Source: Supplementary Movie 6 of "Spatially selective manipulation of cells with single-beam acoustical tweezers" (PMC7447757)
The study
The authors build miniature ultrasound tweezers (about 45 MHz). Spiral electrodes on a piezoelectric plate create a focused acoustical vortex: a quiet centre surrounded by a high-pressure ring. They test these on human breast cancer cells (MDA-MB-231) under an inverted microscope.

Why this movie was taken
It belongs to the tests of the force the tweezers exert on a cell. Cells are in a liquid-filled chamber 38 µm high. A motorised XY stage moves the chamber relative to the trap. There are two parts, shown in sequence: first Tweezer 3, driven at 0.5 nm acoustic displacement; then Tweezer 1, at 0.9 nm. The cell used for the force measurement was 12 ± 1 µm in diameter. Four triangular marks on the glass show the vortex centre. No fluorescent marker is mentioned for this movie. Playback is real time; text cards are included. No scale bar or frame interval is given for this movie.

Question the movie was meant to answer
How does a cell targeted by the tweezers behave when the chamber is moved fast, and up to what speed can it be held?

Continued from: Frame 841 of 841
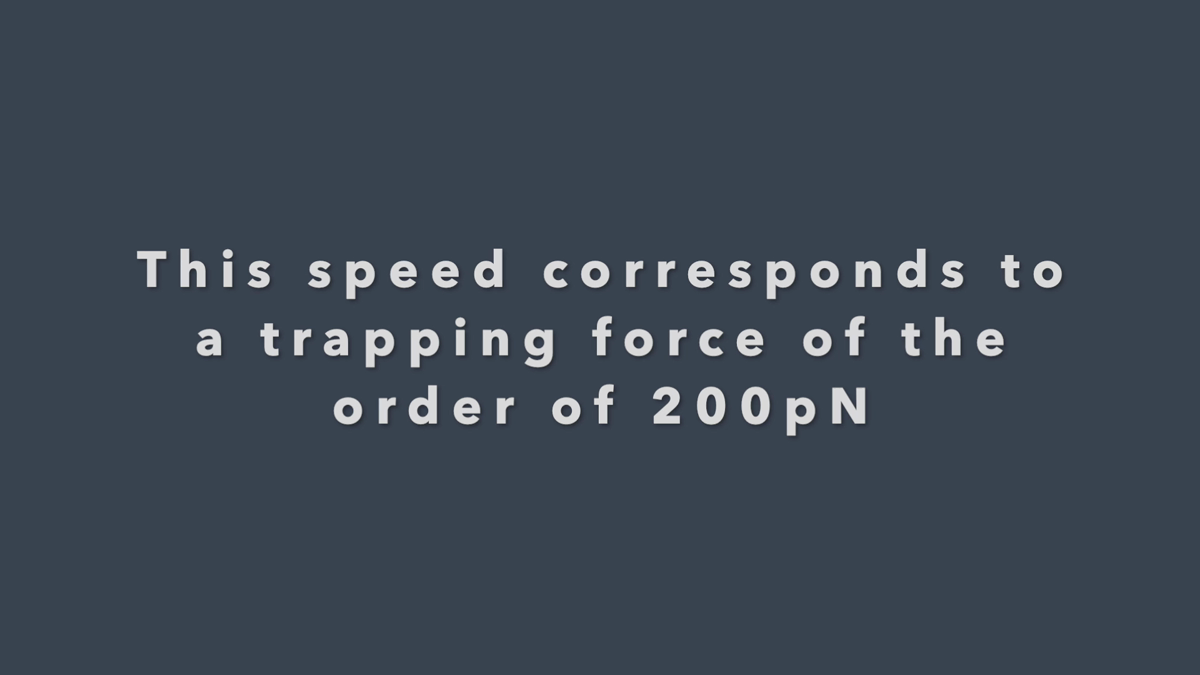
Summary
Suspended MDA-MB-231 cells, rounded by cortical tension, act here as passive bodies positioned by acoustic force and viscous drag. The vortex's high-pressure ring should hold a cell in its quiet core, while moving liquid pulls it out in proportion to speed.

In part one (frames 203–397; stated 0.4 mm/s), a cell near the marks jumps about one and a half diameters at the start, probably as the sound comes on, then stays beside one mark while neighbours, debris and a filament stream past. It is therefore free of the glass and held. It remains round and is still in place when the chamber stops (385–397).

In part two (frames 581–691; stated maximum 1.2 mm/s), the core starts empty. A cell is brought beside a mark, jumps to the trap position (605–607), and sits half to nearly one diameter downstream as flow rises. The recording is probably cut between 665 and 667, where all neighbours change and the held cell looks smaller. After a pause the held cell springs back, then leaves downstream in the fastest burst (681–685), still round. Cards fill the remaining frames.

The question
Largely answered. A targeted cell stays near the fixed trap, round, while untrapped cells move with the chamber (205–397). At higher speed it is displaced downstream and then lost (607–687; core still empty at 691).

The cards imply holding at 0.4 mm/s and escape by 1.2 mm/s. Without a scale bar or frame interval I could not measure either, but the chamber's peak speed, in cell diameters per frame, is about three times higher in part two, and a cell is still held at about two and a half times part one's peak. The authors' force of about 200 pN agrees with a wall-corrected estimate of about 190 pN. A neighbour crossed the core during the escape and left almost touching the lost cell, and only one escape is shown, so the limit is approximate.

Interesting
First, the vortex grips cells outside its core when flow is slow. One neighbour keeps about seven diameters from the target while debris passes (203–263), and two others slide round the target about six diameters out before being swept off (607–653). Weaker secondary rings, known to trap particles in related tweezers (PMC6461452), are the likely cause and would limit selectivity in dense samples; streaming could contribute. I am fairly sure. Mapping the field, and tracking tracer beads with sound on and off, would separate these.

Second, a touching pair turns by about 65° as one unit while passing about four diameters from the trap (345–365), whereas a pair passing much farther away does not turn (361–381). The cells probably adhere to each other, but hydrodynamic coupling is possible, and a single cell passed closer without deflection (325–335); confidence is low to moderate. Calcium removal or adhesion-blocking antibodies, compared with bead pairs, would test this.

Third, a few round cells carry small bumps (203, 581). These could be blebs, marking weak membrane–cortex attachment or early damage, or merely debris. They are present when each part opens, so the movie gives no reason to blame the sound; confidence is low. Membrane and actin labels with a viability dye, before and after trapping, would tell.

